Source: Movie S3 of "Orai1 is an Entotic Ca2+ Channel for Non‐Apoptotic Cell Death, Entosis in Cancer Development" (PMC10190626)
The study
Entosis is a process in which one living cell enters a neighbouring cell of the same type, forming a cell-in-cell structure. The authors detach human MCF7 breast cancer cells from their substrate, film them in pairs, and test whether and how intracellular calcium takes part.

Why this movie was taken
To look at calcium close to the plasma membrane in the invading (inner) cell of a pair during engulfment. The cell expresses mCherry-GCaMP6s-CAAX, a membrane-targeted reporter: GCaMP6s (green) is brighter when calcium rises; mCherry (red) does not respond to calcium and shows where the reporter is. The engulfing partner is not labelled in the frames, and its position is not stated. Single panel, live confocal imaging; the paper's live imaging was done in 0.3% low-melting agarose at 37 °C. The printed clock runs from 0 to 05:01.971, read as min:s (about 5 min); about 32 distinct frames suggest roughly 10 s spacing. Scale bar 5 µm.

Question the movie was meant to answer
Does the calcium signal near the membrane of the invading cell change over time, and if so, when and where in the cell?

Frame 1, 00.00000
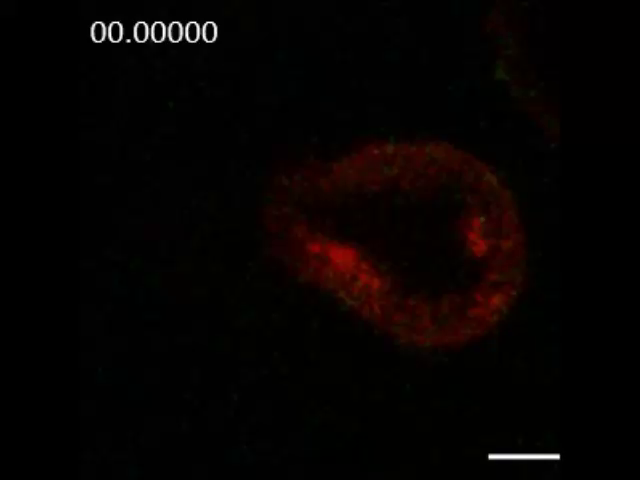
The invading cell is at calcium rest: GCaMP6s is barely above background around its periphery, while mCherry shows that the reporter is present there, so the weak signal is not for lack of sensor. In entosis generally, detached epithelial cells adhere through E-cadherin, and the inner cell drives its own entry with Rho/ROCK-dependent actomyosin; actin and phosphorylated myosin light chain gather at its rear, away from the junction (PMC4091095). Calcium could feed into this machinery, for example through calmodulin and myosin light-chain kinase. The CAAX tail anchors the sensor to membranes, so the experiment can ask whether calcium rises beneath the plasma membrane, and whether it does so locally or all around.

The cell is about 18–19 µm long, rounded at one end and tapering at the other, a polarity that fits invasion, although without a visible partner I cannot say which end faces the host. The dark interior is probably the nucleus, which excludes the reporter. mCherry also fills the surrounding cytoplasm and concentrates in patches beside the nucleus, probably Golgi or endolysosomal membranes carrying the lipidated protein. Those patches mark reporter accumulation rather than calcium. A CAAX-anchored sensor should face the cytosol on either kind of membrane; only copies taken into an acidic interior would lose GCaMP fluorescence before mCherry. A second, faint reporter-bearing cell lies nearby, its role unclear.

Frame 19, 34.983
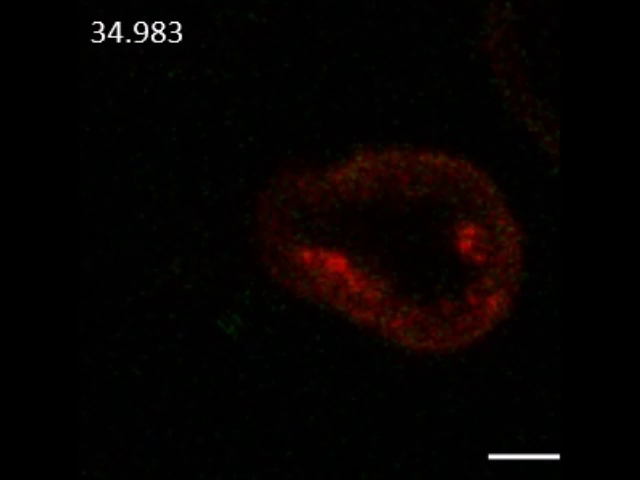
The invading cell stays at calcium rest through these 35 s. GCaMP6s remains a sparse speckle along the periphery, and the slight gain at the edge beside the nucleus is no larger than the frame-to-frame noise, so I would not call it a local calcium rise. Resting cells hold calcium low by pumping it out of the cytosol and into the ER. With samples about 11 s apart, a brief, confined flicker beneath the membrane could still be missed.

The cell also keeps its rounded-and-tapered outline, with no clear advance or new constriction. That is expected, since entotic entry generally takes tens of minutes or longer. The mCherry-rich patch beside the nucleus at the rounded end becomes more compact, probably through membrane traffic or a small focal shift. A faint green-channel speck outside the tapered end has no mCherry with it, so it is not evidence of sensor activity in this cell.

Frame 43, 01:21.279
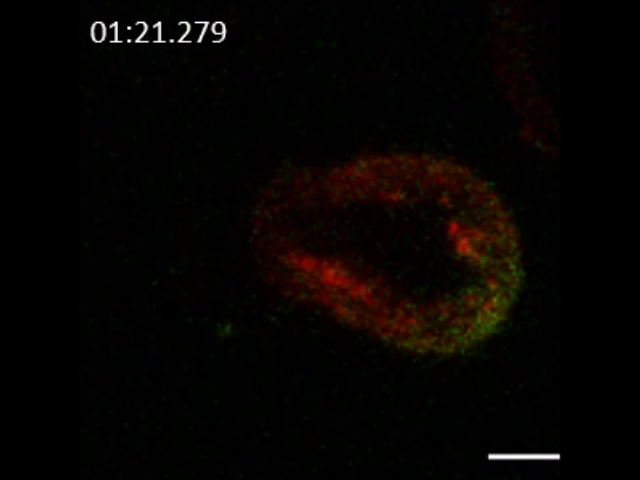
The invading cell leaves calcium rest with a local rise at its rounded end. GCaMP6s stays near baseline through 1:09.6, then clearly brightens by 1:21.3, so the onset falls within one roughly 12 s interval. The signal is strongest along one side of the rounded edge, where it reaches about six times its resting level, and weakens along both flanks, while the tapered end stays near rest. mCherry shows no matching increase there, so this reports calcium rather than sensor accumulation or refocusing.

The rise is local along the cell's length but not confined to the cortex. At the origin GCaMP6s has risen by a similar factor from the edge to the membranes beside the nucleus, about 4 µm in; the edge looks brighter mainly because more sensor sits there. The origin could therefore be plasma-membrane channels, perhaps stretch- or store-operated, with calcium already diffused inward, or IP3-triggered ER release. Buffers and pumps could confine it, or this may be a wave caught early; one time point cannot separate these. If the rounded end is the rear, calmodulin–MLCK could boost myosin contraction there and push the cell inward, but that is a guess: its outline has barely changed.

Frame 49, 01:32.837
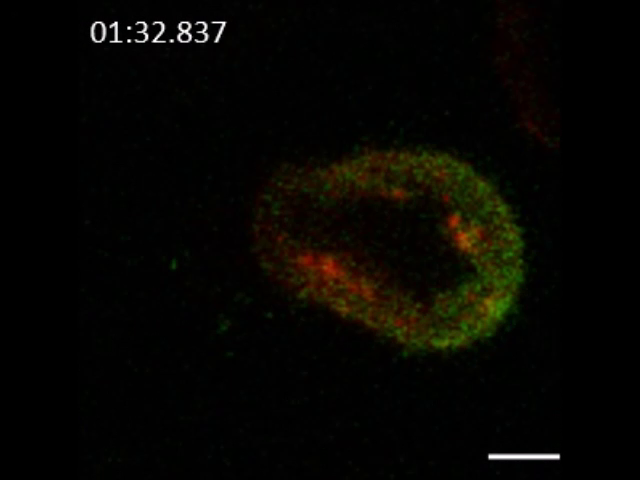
The calcium rise is spreading through the invading cell rather than staying confined, so the earlier rise was the start of a wider transient. Within about 12 s, GCaMP6s brightens around the whole rounded end and along both flanks. It remains strongest where it began, at about 11 times rest, and weakest at the tapered tip, at 4–5 times rest. mCherry does not rise with it, which again points to calcium rather than more sensor.

Calcium lights the cytoplasm between the edge and the nucleus all around the cell, where the reporter probably sits on internal membranes. The rise relative to rest is about as large there as at the edge, so the spread runs along the cell rather than visibly inward from the cortex. The nuclear region stays darker because it lacks sensor, and so says nothing about nuclear calcium. The origin brightens as the signal spreads, which suggests that calcium is still being supplied there. Diffusion from sustained entry could cover this distance in the time, as could calcium-induced release through ER IP3 receptors; the sampling cannot separate them. The outline barely changes, so no contractile response is visible yet.

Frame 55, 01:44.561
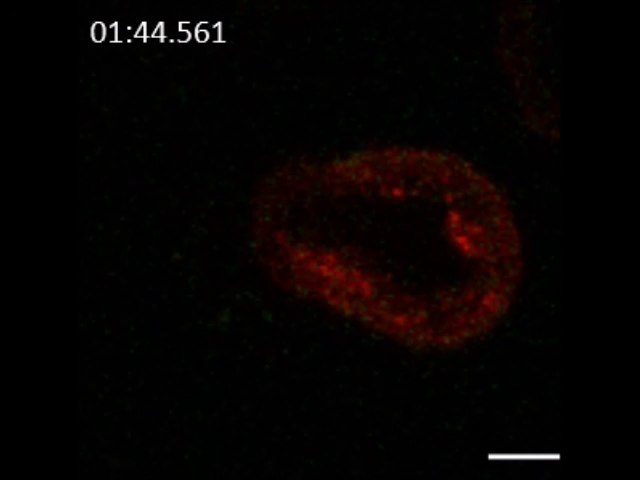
The invading cell has ended its calcium transient. Within about 12 s GCaMP6s falls almost to resting level around the whole rounded end, both flanks and the cytoplasm around the nucleus. mCherry persists in the same pattern, so calcium has fallen; the cell has not lost sensor or left focus. The origin darkens with the rest, so whatever supply fed it has stopped or dropped well below the clearance rate.

Calcium was visibly raised for at least 12 s and at most about 35 s. The cell probably clears it with plasma-membrane pumps and SERCA, which refills the ER. GCaMP6s itself releases calcium slowly, so free calcium may have fallen faster than the signal. Full recovery fits a regulated pulse and argues against a lasting membrane leak, but does not separate channel entry from ER release. The outline still shows no clear contraction; calcium-triggered myosin activation could lag or be too slight to resolve here.

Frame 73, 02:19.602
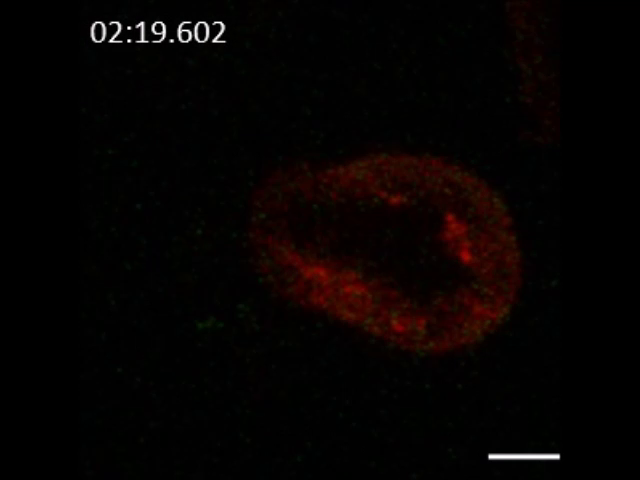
The invading cell holds calcium at rest for these 35 s. GCaMP6s stays a sparse speckle around the whole periphery, with no second rise at the rounded end where the transient began. The pulse was therefore followed by a genuine quiet period. The cell may be refilling its ER through SERCA while IP3 receptors recover from calcium-dependent inhibition, or the stimulus that opened a membrane channel may simply have gone. Only another pulse, and where it starts, would show whether this is a repeating pattern. A flicker shorter than the roughly 12 s sampling could still be missed.

The cell has not visibly contracted or advanced about 47 s after the brightest frame. Calcium–calmodulin activation of MLCK generally acts within seconds to tens of seconds, so this weakens the idea of a lagging shape change from this one pulse, though cortical tension could rise without altering the outline. The mCherry-rich patches beside the nucleus shift slightly, probably through ordinary membrane traffic.

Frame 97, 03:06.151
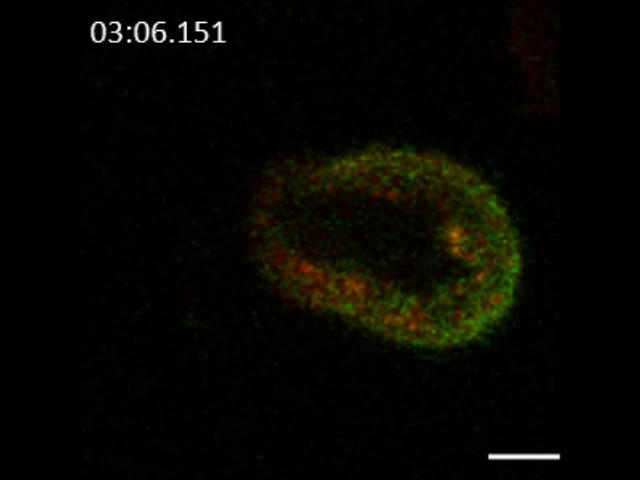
The invading cell fires a second calcium transient, and it begins where the first did. GCaMP6s stays at rest through 2:42.8; at 2:54.5 it is faintly raised, to about 1.7 times rest, on the same side of the rounded end, while the flanks and tapered end are still quiet. By 3:06.2 it is bright around the rounded edge, along both flanks and into the cytoplasm around the nucleus, with the tapered tip weakest. mCherry does not rise with it. The shared origin suggests a stable site: in other cells calcium puffs recur at a few immobile IP3-receptor clusters tethered beneath the plasma membrane (PMC8302619), and a fixed patch of entry channels would look the same.

The onsets are about 82–105 s apart, with at least 58 s of rest between. That fits refilling of ER stores and IP3-receptor recovery, or repeated opening of plasma-membrane channels; two pulses do not establish a rhythm. The patch beside the nucleus responds again, as it did in the first pulse, so at least part of its sensor is functional and faces the cytosol. That is expected for a CAAX anchor on Golgi or endosomal membranes alike. The tapered end is slightly broader, but no clear contraction accompanies the pulse.

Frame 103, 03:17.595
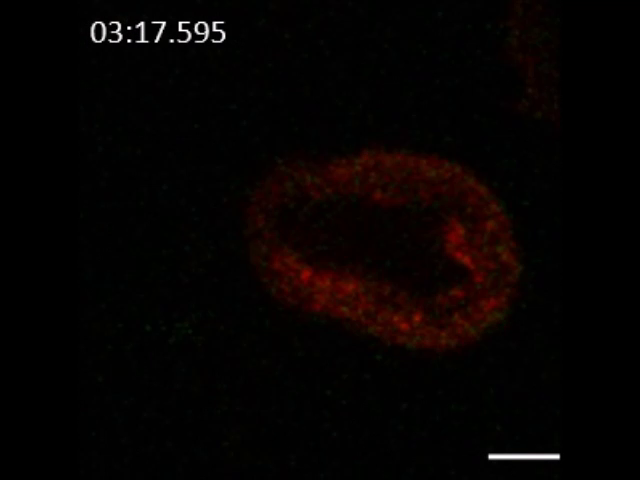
The invading cell has ended its second calcium transient as abruptly as the first. GCaMP6s falls to sparse, near-resting speckle around the rounded end, both flanks and the perinuclear cytoplasm within about 11 s, while mCherry keeps its pattern. The rounded end, strongest at the peak, shows no lingering signal, so calcium supply there has stopped or dropped well below clearance, probably by plasma-membrane pumps and SERCA.

Counting its faint start, this pulse was visible in two samples, so calcium was raised for about 12–35 s, the same limits as the first. Two brief, self-ending pulses from the same side strengthen the case for regulated signalling over membrane damage, but still do not separate channel entry from ER release.

The patch beside the nucleus loses GCaMP6s signal but keeps mCherry, supporting a calcium-responsive, cytosol-facing sensor there. The outline shows no clear contraction or advance, so any mechanical effect of these pulses remains unresolved.

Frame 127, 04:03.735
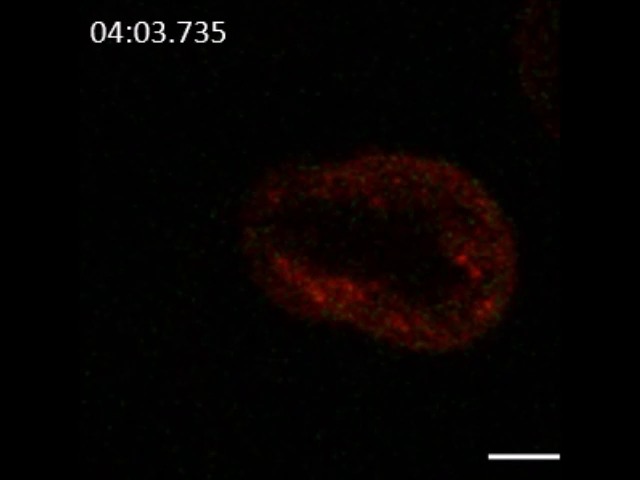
The invading cell is back at calcium rest and stays there for these 46 s. GCaMP6s remains a sparse speckle around the periphery, and the few extra specks along the rounded end at 4:03.7 are no larger than the flicker between samples, so I would not call them a new onset. This second quiet period is still shorter than the 58 s or more of rest between the first two pulses. The silence therefore fits a cell that is refilling its ER or whose channels are recovering, but equally one whose stimulus has stopped. If the earlier spacing held, a third pulse would begin between about 4:04 and 4:39.

The mCherry-rich patch beside the nucleus at the rounded end shrinks from an elongated crescent to a few small spots, probably Golgi or endosomal membranes rearranging or leaving the focal plane. It does so without a calcium change. The outline shows no contraction tied to a pulse almost a minute after the second peak. The tapered end is nonetheless about 1 µm broader than at the start, a slow change that does not step with either pulse.

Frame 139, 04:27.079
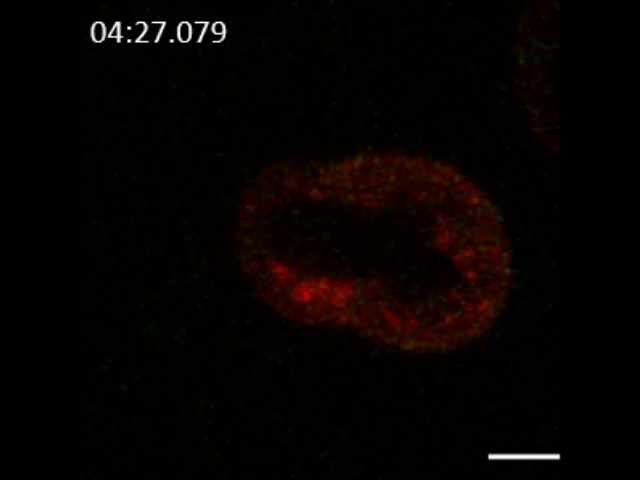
The invading cell is still at calcium rest, with GCaMP6s a sparse speckle along the rounded end, both flanks and the tapered end. A faint gain on one flank is within the flicker between samples, so it is not an onset. The cell has now been quiet for about 70 s, within the 58–82 s possible for the rest between the first two pulses. A third pulse is therefore about due, and the silence cannot yet distinguish a recovering ER store or channel from a stimulus that has ended.

The reporter-rich membranes along one flank, toward the tapered end, gather into a brighter, more compact mCherry patch without a matching GCaMP6s rise. This is probably Golgi or endosomal traffic, or a small focal shift, rather than calcium signalling.

The cell is slowly shifting its bulk toward the tapered end. Since the start that tip has moved outward about 1.8 µm, the rounded end has followed by about 0.9 µm, and the nuclear region has shifted nearly 3 µm the same way. The tapered end is blunter and broader, with a shallow indentation on each flank, but the cell has not narrowed there, so this is not a constricting neck. It could be early advance into the partner; slight rotation would look similar, and the change is not timed to either pulse.

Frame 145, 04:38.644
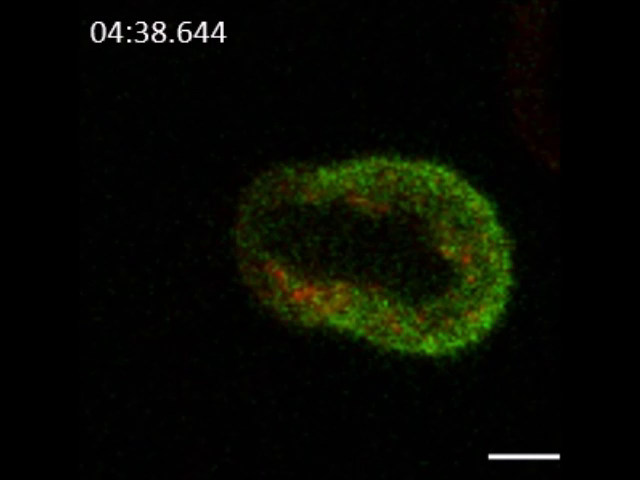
The invading cell fires a third calcium transient, the brightest sampled. Within about 12 s, GCaMP6s goes from resting speckle to about 14 times its resting level across the cell, against 8–9 times at the brightest frames of the first two, although sampling may have missed their true peaks. It is bright along the rounded edge, both flanks and the perinuclear cytoplasm and fades toward the tapered tip. mCherry shows no comparable increase. The gradient is shallower than before: relative to rest, the tip rises about 10-fold and the rounded end about 15-fold. The mCherry-rich flank patch near the tapered end also rises about tenfold, so much of its sensor works and faces the cytosol.

This onset comes 93–116 s after the second, against 82–105 s before, so a regular interval of about 93–105 s fits both. Each pulse followed at least 58 s of rest. That fits an intrinsic cycle, such as ER refilling and IP3-receptor recovery, though repeated channel opening remains possible. The source is hidden this time because the rise is already widespread.

The tapered end stays broad and its flank indentations do not deepen, so a contractile response remains unresolved.

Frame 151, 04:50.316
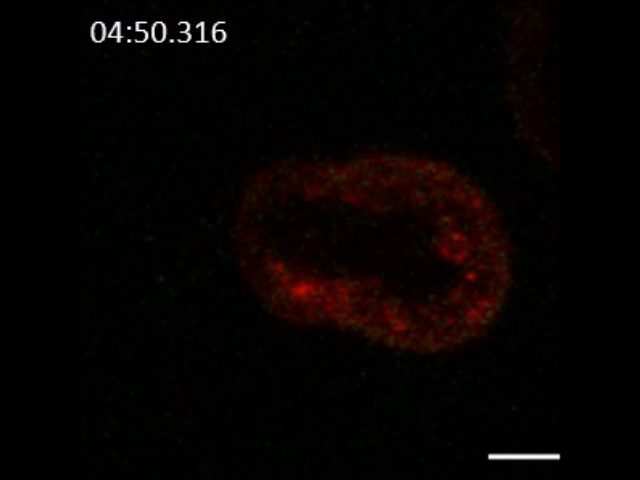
The invading cell has ended its third calcium transient as quickly as the first two. Within about 12 s GCaMP6s drops to sparse, near-resting speckle around the rounded end, both flanks and the perinuclear cytoplasm, while mCherry persists, so calcium fell and sensor was not lost. This rise, unlike the others, appears in one sample only and lasted less than about 23 s; a common duration of 12–23 s would fit all three. Each time the whole cell recovers without a plateau, so supply shuts off and clearance, probably by plasma-membrane pumps and SERCA, catches up, even after the brightest pulse. That supports discrete, repeated signalling, but its source is still unresolved.

Beside the nucleus at the rounded end, mCherry now outlines a ring about 2 µm across, probably a large endosome or macropinosome, or a curled Golgi element. During the pulse, mCherry showed only separate spots there, so the ring formed or entered focus within these 12 s; one coincidence does not tie it to the pulse. The flank indentations have not clearly deepened, and no contraction or advance follows.

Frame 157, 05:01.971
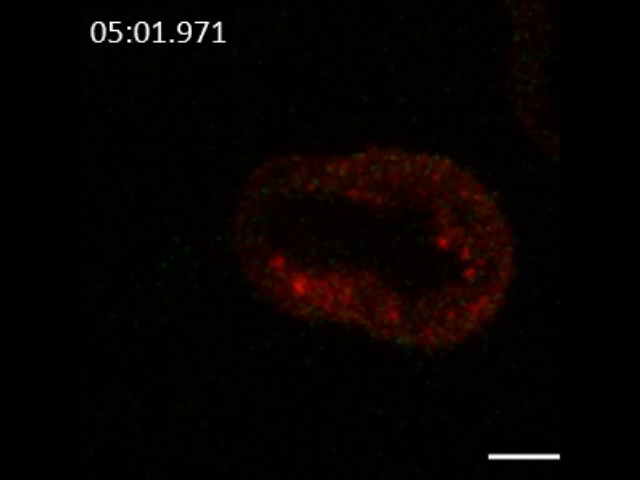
The invading cell is at calcium rest as the movie ends. GCaMP6s stays a sparse, near-baseline speckle around the rounded end, flanks and tapered end, so the third pulse, like the others, leaves no plateau or immediate rebound. At the earlier spacing a fourth would not be due until about 6:00, so this silence does not show that the signalling has stopped.

Beside the nucleus, the mCherry ring gives way to a few separate spots within 12 s without a calcium rise. A stable large vacuole is therefore less likely than small Golgi or endosomal elements briefly lying in a ring, although a focal shift could also hide one.

Over five minutes, near-membrane calcium changes as three brief pulses, strongest at the rounded end and reaching the cytoplasm; the two caught early begin on the same side of that end. Whether they come from channel entry or ER release is unresolved. The cell ends about 1 µm longer, with a broader tapered end and its nuclear region shifted toward it. This came gradually, with no constricting neck and no step at a pulse, so any link to actomyosin-driven entry remains a guess.

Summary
The invading cell keeps calcium low beneath its membrane and interrupts that rest with three brief pulses. The first begins on one side of the rounded end between 1:09.6 and 1:21.3, spreads by 1:32.8 along both flanks and through the perinuclear cytoplasm, and is gone by 1:44.6. The second starts faintly on the same side by 2:54.5 and is widespread at 3:06.2; the third is caught already widespread at 4:38.6 and is the brightest sampled. Both are cleared by the next sample. Each is strongest at the rounded end and weakest at the tapered tip. mCherry does not rise with them, so calcium changed rather than sensor amount. Plasma-membrane channels or ER IP3 receptors could supply the calcium, and pumps, including SERCA, probably remove it; the movie does not separate these.

The cell also changes shape slowly. Its tapered tip moves outward by about 2 µm while the rounded end follows by about 1 µm, so the cell lengthens by roughly 1 µm, and its tapered end broadens. The shallow waist is the shoulder of that broadening end, not a narrowing neck. In entosis generally, actomyosin drives entry; whether these pulses feed it is a guess.

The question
Yes: calcium near the invading cell's membrane changes over time, as three transients separated by rest. The evidence is clear for timing: rest at 0:00, 4:27.1 and 5:02.0; elevation at 1:21.3–1:32.8, 2:54.5 (faint) to 3:06.2, and 4:38.6; recovery at 1:44.6, 3:17.6 and 4:50.3. Location is answered partly. The rounded end is consistently strongest, and both onsets caught early are on its same side. Less sensor at the tapered tip exaggerates the gradient, but it remains relative to rest: about 2.5-fold in the first pulse, 1.5-fold in the third. The rise is as large, relative to rest, on internal membranes as at the edge, so it is not purely cortical. With the partner unseen, the movie cannot show whether the rounded end is rear or contact, or whether calcium drives engulfment.

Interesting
1. The brightest frames are about 93 and 92 s apart, suggesting an oscillator, perhaps ER refilling with IP3-receptor recovery. Confidence is moderate, with three pulses and 12 s sampling. In the paper's companion movie with the engulfing cell labelled, brief pulses also recur, often 80–150 s apart in the first 13 min, so pulsing may not be special to the invader. Test with faster, longer imaging of both partners, IP3-receptor or SERCA inhibition, and calcium-free medium.

2. The reporter-free, probably nuclear, region shifts about 3 µm toward the tapered end, more than either end of the cell moves. This could be the cell body and nucleus being pushed forward during entry. Confidence is low to moderate: simple drift is insufficient, but rotation remains possible, and no step follows a pulse. Test with 3D imaging of a labelled partner, nucleus and myosin, with ROCK inhibition.

3. Two pulses start at one site. Immobile IP3-receptor clusters beneath the plasma membrane can seed repeated release (PMC8302619), and a patch of entry channels could do the same. Confidence is moderate for the shared site and low for its cause. Test with subsecond imaging of the rounded end, labelled channels and ER–plasma-membrane junctions, and channel loss.

